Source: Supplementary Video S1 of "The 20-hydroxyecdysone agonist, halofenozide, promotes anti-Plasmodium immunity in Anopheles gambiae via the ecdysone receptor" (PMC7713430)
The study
The authors apply halofenozide, a non-steroidal agonist of the insect hormone 20-hydroxyecdysone, to adult female Anopheles gambiae mosquitoes and test whether it affects infection with the rodent malaria parasite Plasmodium berghei. They also test whether the compound acts directly on the parasite.

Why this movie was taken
It is one of two movies of a motility assay on parasites alone, without mosquitoes. Blood enriched in P. berghei-GFP gametocytes was cultured for 24 h at 19 °C in ookinete medium with halofenozide in acetone, or with acetone alone (control). The culture was mixed with an equal volume of Geltrex basement membrane matrix, set for 5 min under a coverslip and filmed at room temperature. Green is GFP made by the parasites. Single field, fluorescence microscope, 20× objective, one frame every 15 s for about 15 min; no scale bar. The caption does not name the treatment; the order in the text suggests this is the acetone control, but this is unsure.

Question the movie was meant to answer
Do the cultured ookinetes move in the matrix, and how, under this treatment?

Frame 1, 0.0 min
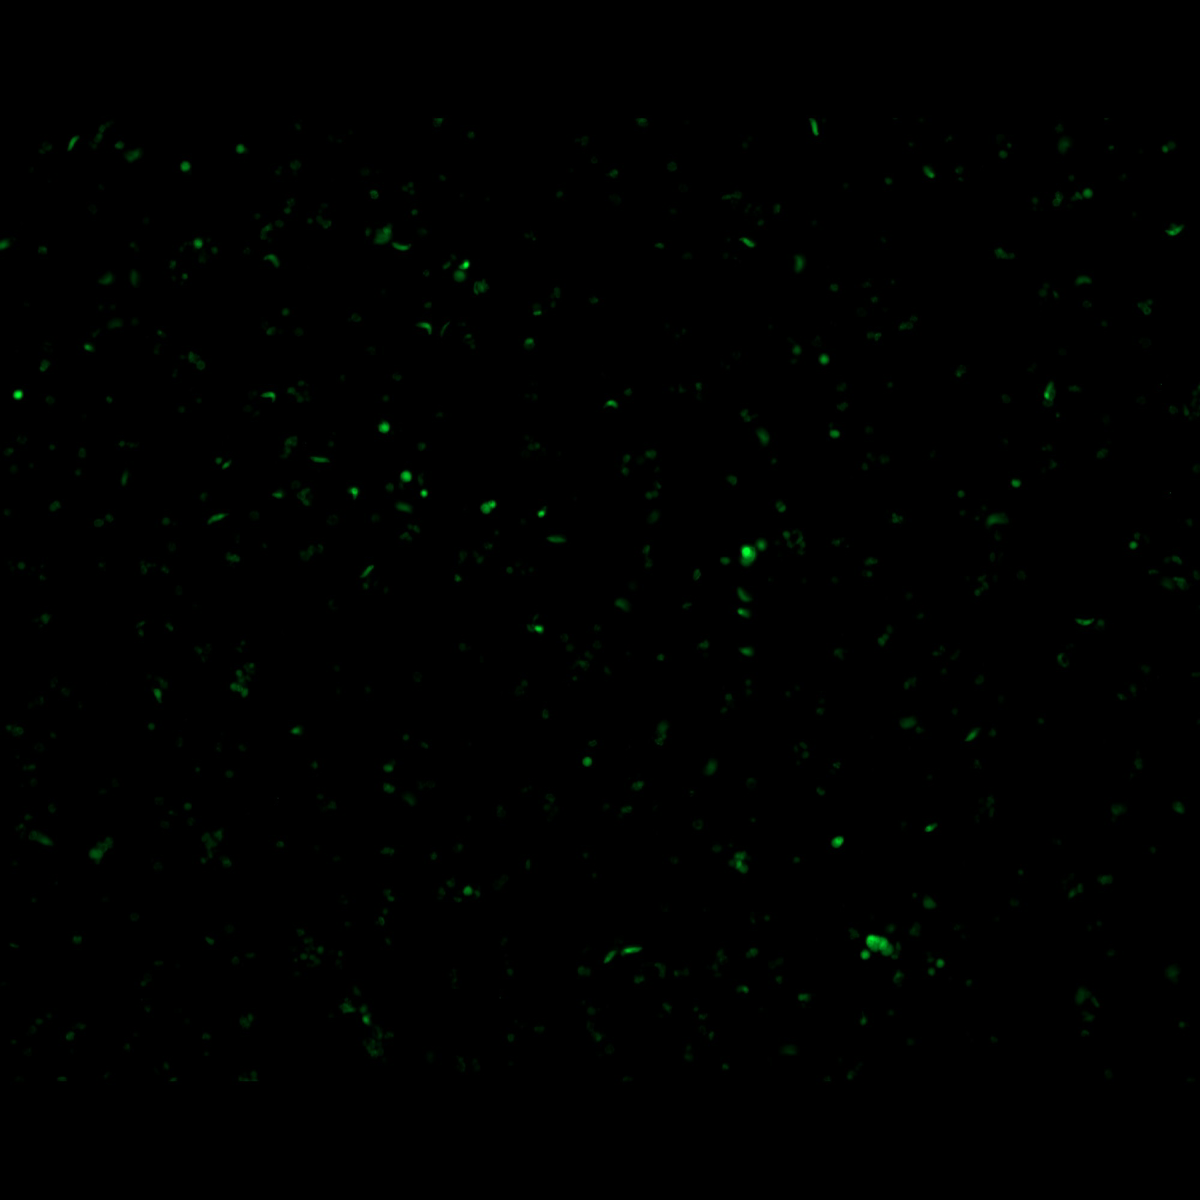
After 24 h in culture, the parasite population has reached mixed stages of its mosquito phase. Slender, curved GFP-bright cells have the crescent form of ookinetes, while round bright cells are probably unfertilised female gametes, zygotes or gametocytes that did not transform. A few bodies look round with an attached lobe, which could be retorts (zygotes growing out into ookinetes) or simply touching cells. The broad blurred ovals are probably ookinetes lying above or below the focal plane. Most of the several hundred dim bodies are different: they are small and fairly sharp, some ring-like or clumped, and well under an ookinete's length, so they are more likely leftover blood-stage parasites or cell remains than ookinetes at depth.

In a mosquito, the ookinete must leave the blood meal, cross the midgut epithelium and stop at the basal lamina to become an oocyst. It has no flagellum. Work on ookinetes shows that they glide: micronemes at the front secrete adhesins such as CTRP, and myosin A working on short actin filaments beneath the plasma membrane drives adhesins rearward, pushing the cell forward. Geltrex supplies a basement-membrane-like substrate to grip.

With no mosquito present, the assay asks whether the treatment affects this motor machinery directly; halofenozide's known target, the insect ecdysone receptor, is not known in Plasmodium. The crescents show that differentiation has succeeded in at least part of the culture, but one frame cannot show who is gliding. Round cells, lacking polarity, should stay put and serve as landmarks.

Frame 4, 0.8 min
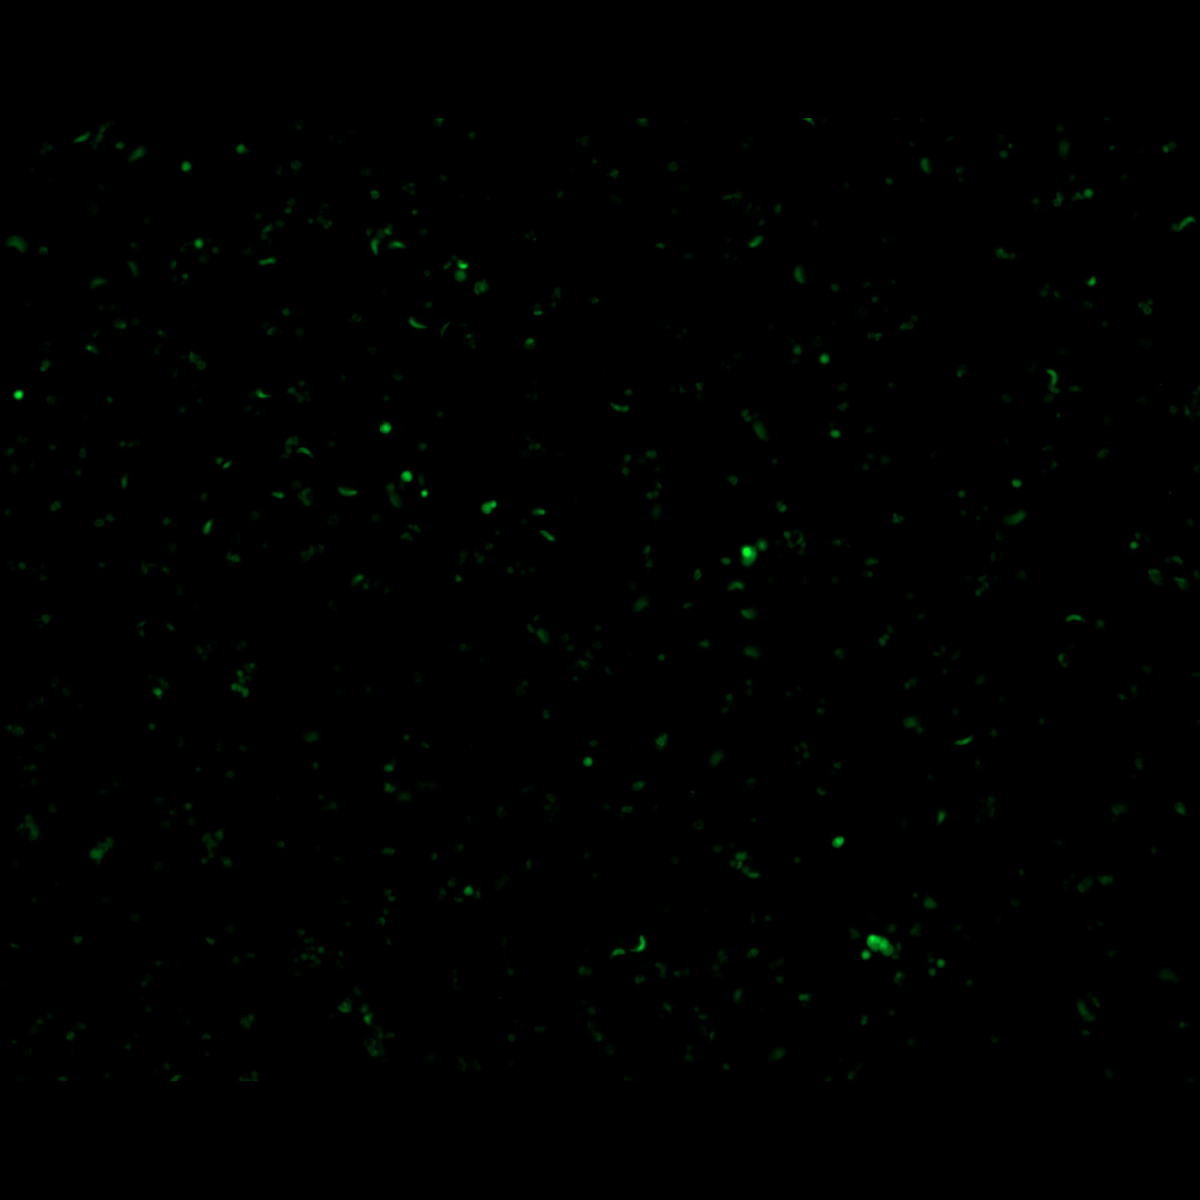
Many of the ookinetes are actively gliding: within 45 s, crescents shift by roughly half to one body length, while the round cells and clusters between them hold their positions. That contrast rules out gel flow or stage drift, and it supports the earlier guess that unpolarised round cells would serve as landmarks. Some crescents also stay put, so motility is uneven across the population.

The gliders rotate as they advance. One crescent beside a small round cell turns from cupped to nearly straight to arched while moving away from it, and another also reverses its curve. A rigid curved cell rolling about its long axis would look like this, in line with the corkscrew gliding known for ookinetes in gel, although active bending could contribute: one cell briefly takes an S shape. Other parasites lengthen from a spot into a crescent or fade, probably tilting through the focal plane. The actomyosin motor and adhesion therefore work in many of these cells under this treatment, whichever it is.

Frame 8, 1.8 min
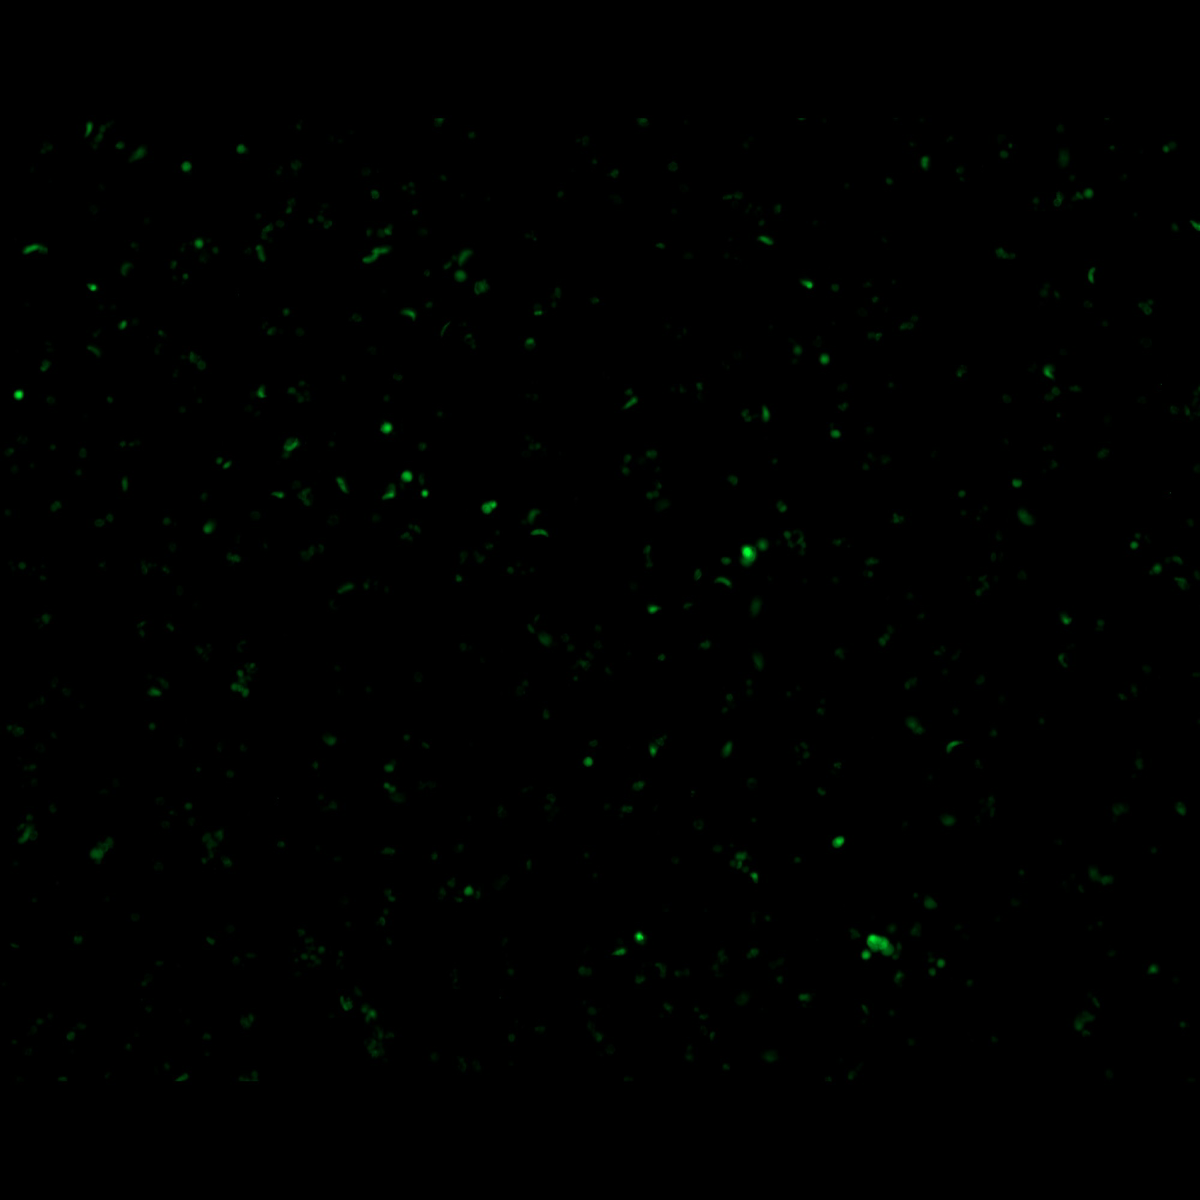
The ookinetes keep gliding and are clearly moving in three dimensions. One crescent at the edge of the field advances about a body length and sharpens from a blur, and several other dim parasites brighten as they move, so they are probably travelling toward the focal plane. In the lower half of the field, a crescent shortens into a bright spot by 1.2 min and stays that way, most simply because the cell has turned end-on and its GFP is stacked along the viewing axis. Rounding up or dying is possible but less likely so quickly; a return to crescent form would settle it.

The crescent near the bright central cell swings from cupped through straight to arched while moving away, again fitting corkscrew gliding. Taking an ookinete as roughly 10 µm long, the clear gliders cover several micrometres per minute. One slim crescent stays fixed in place and shape, so ookinete form alone does not guarantee gliding: it may lack adhesion, motor activation or viability.

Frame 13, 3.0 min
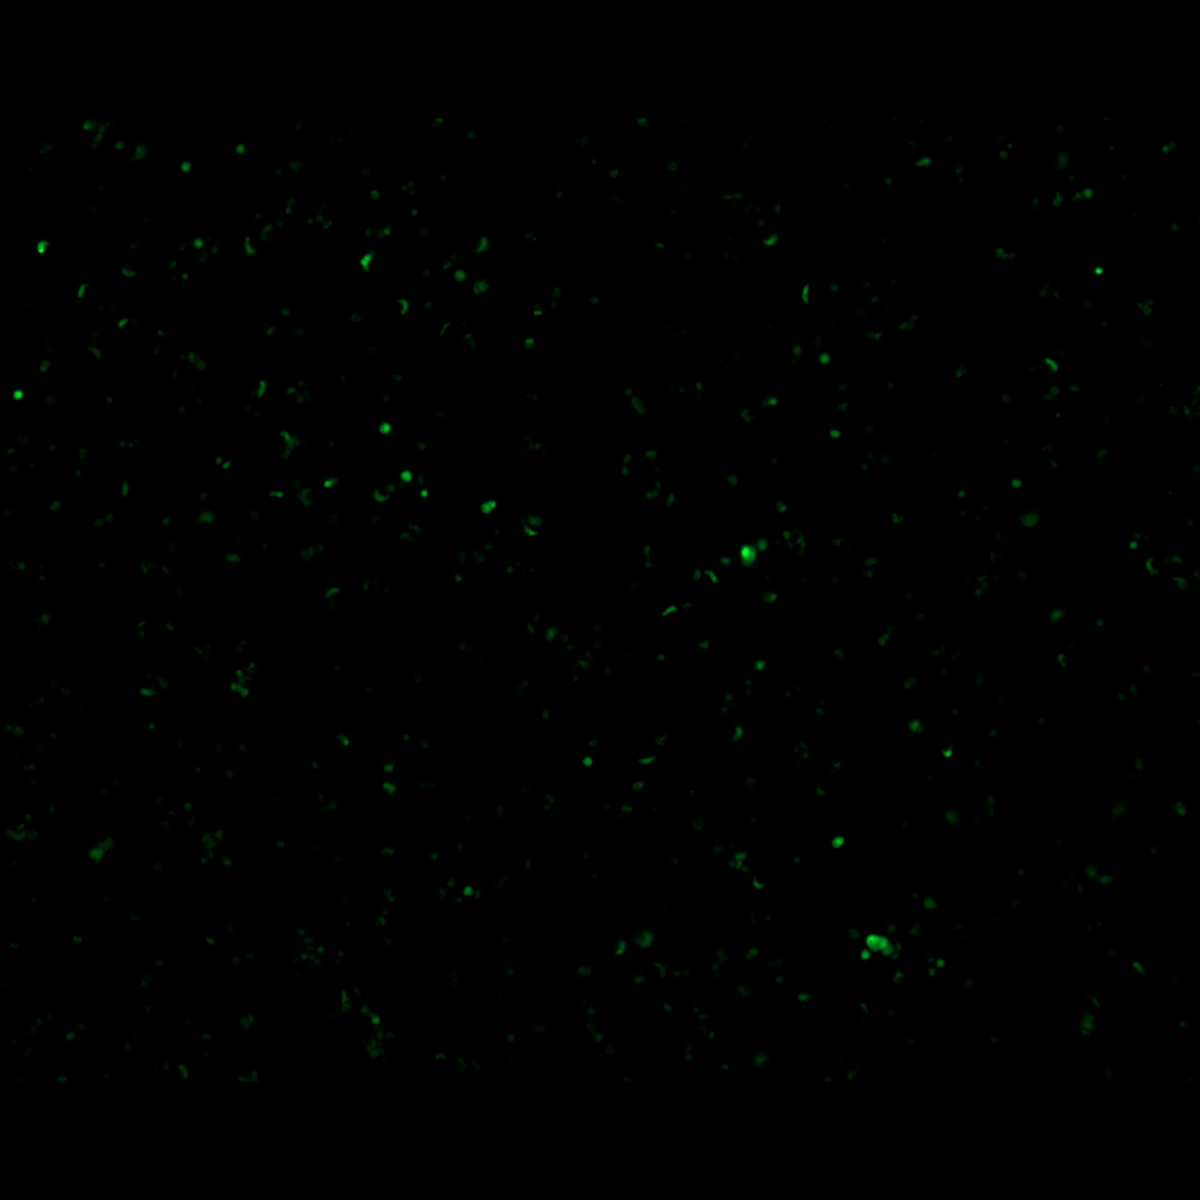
The ookinetes go on corkscrewing through the matrix, and shortening into a spot now proves reversible. One crescent in the upper part of the field contracts to a compact bright body by 2.2 min, then reopens as a crescent facing another way by 3.0 min; another spot opens into a crescent between 1.8 and 2.0 min and glides up to about a body length. Such quick recovery fits tilting end-on and back, not rounding up or death. A bright spot low in the field, probably the cell flagged earlier, instead dims and broadens, as expected if it travels out of focus, though loss of GFP cannot be excluded.

Rolling and progress are not always matched. One crescent goes from arched through straight to cupped in roughly 45 s, about half a turn, yet advances much less than a body length; its motor is probably active while adhesion or the gel limits translation, unless it is moving in depth. The slim crescent remains fixed.

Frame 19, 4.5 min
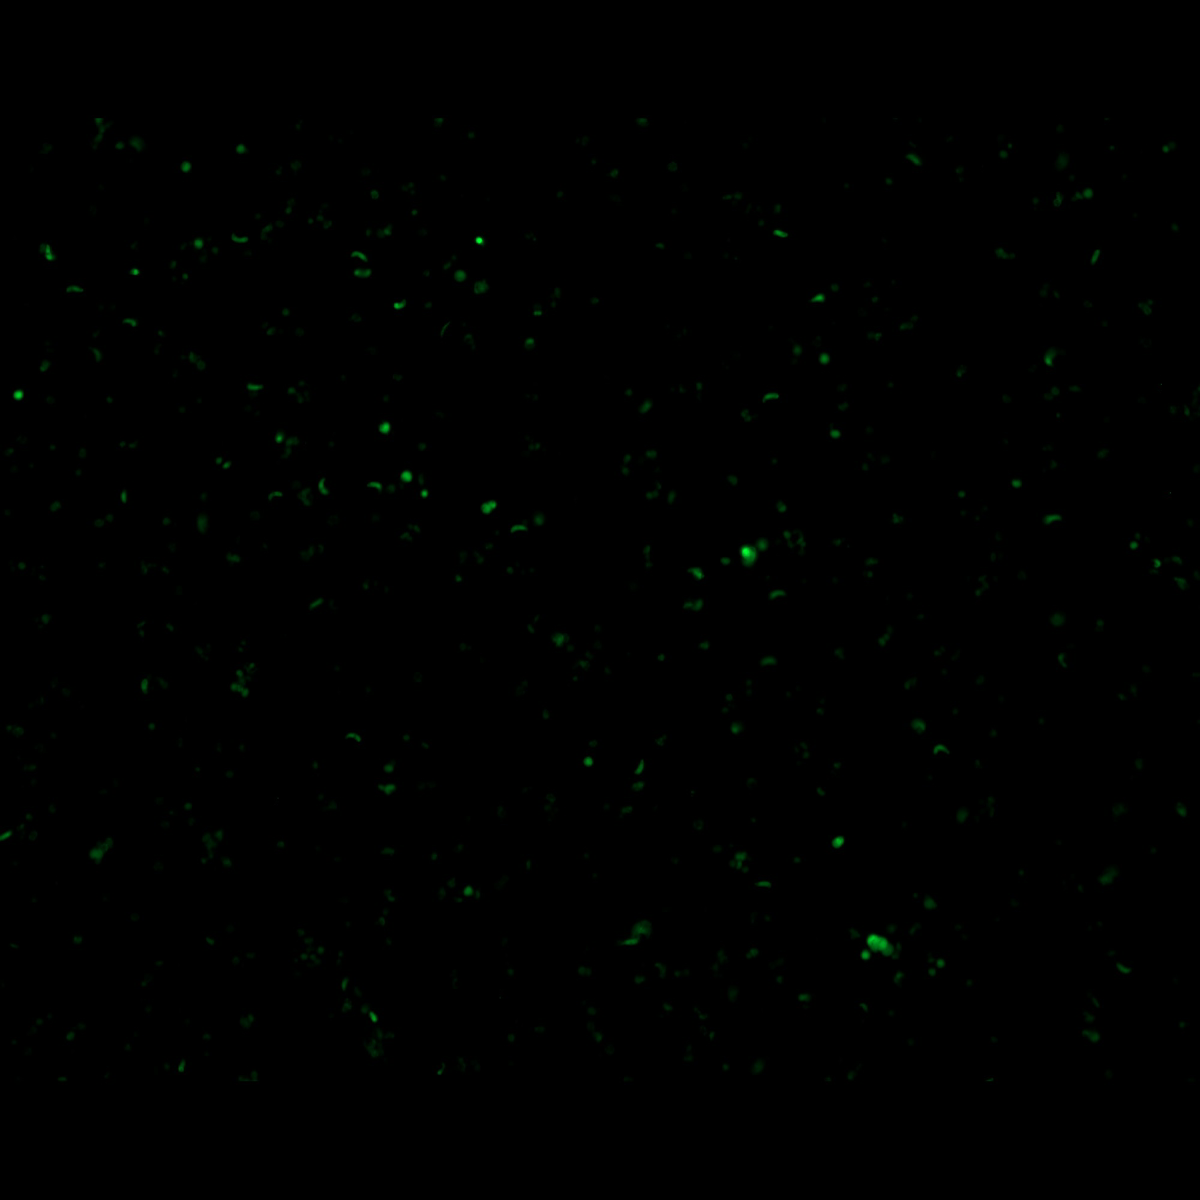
Gliding continues but is easing off: a typical moving ookinete advanced nearly half a body length per minute over the first three minutes and is now nearer 0.3. Gel that is still stiffening, cooling or light could each slow the motor or its grip.

The ookinetes steer independently. Of the two crescents on the far side of the bright central cell's lower neighbours, one moves away from the bright cell while the other moves more than a body length toward it. Both look wavy near 3.8 min, but each is then passing over a small, dim, motionless body, so the S outline comes from two overlapping objects and is no evidence that the ookinete flexes. The crescents pass without dragging these bodies along. Such opposed paths point to each parasite's own motor and adhesions rather than gel flow.

A lobed bright body in the upper part of the field resolves into two crescents between 3.5 and 4.5 min. They were separate at 0.8 min and met near 1.5 min, so these are two ookinetes whose paths crossed, and a lobed outline need not mean a retort.

Tilting still explains the spots: a nearby crescent brightens as it shortens to a point, as stacked GFP should, while several other spots reopen as crescents or rods. Another crescent reorients almost on the spot, so rotation need not bring progress. The slim crescent and round cells stay put.

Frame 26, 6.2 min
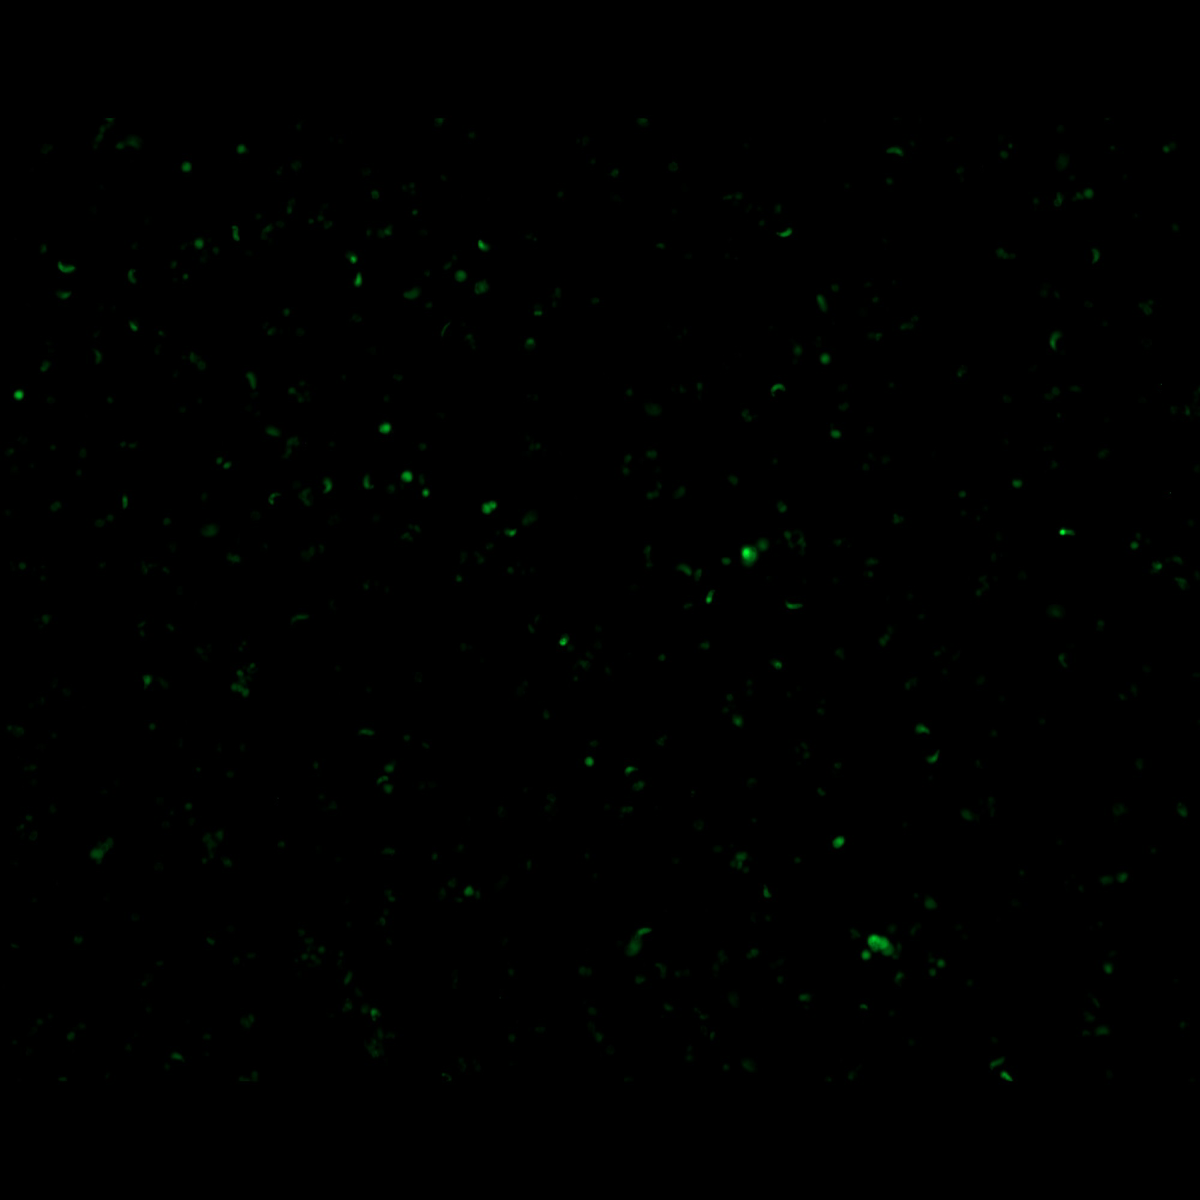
The ookinetes keep gliding, now at roughly half the speed of the first three minutes, and several turn with almost no net travel. One crescent near the bright round cells goes from arched through a straight profile at 4.8–5.2 min to cupped by 5.5–5.8 min, then stands across its former axis by 6.2 min, all within about half a body length. The straight stage marks a roll about the long axis, and the change of axis shows that the cell also swings round. It is probably following a very tight helix, perhaps because adhesion is uneven or the local gel resists advance.

Others travel. The crescent leaving the bright central cell on one side covers only about half a body length and turns end-on near 6.0 min, while a second crescent, receding on the opposite side, covers about one body length, roughly 6 µm/min if an ookinete is 10 µm long. The typical mover manages nearer half of that.

The cell flagged at 4.5 min as a bright point begins to lengthen into a short rod, and another crescent shortens to a spot and reopens as an arch within this interval, further supporting tilting. The slim crescent still does not move.

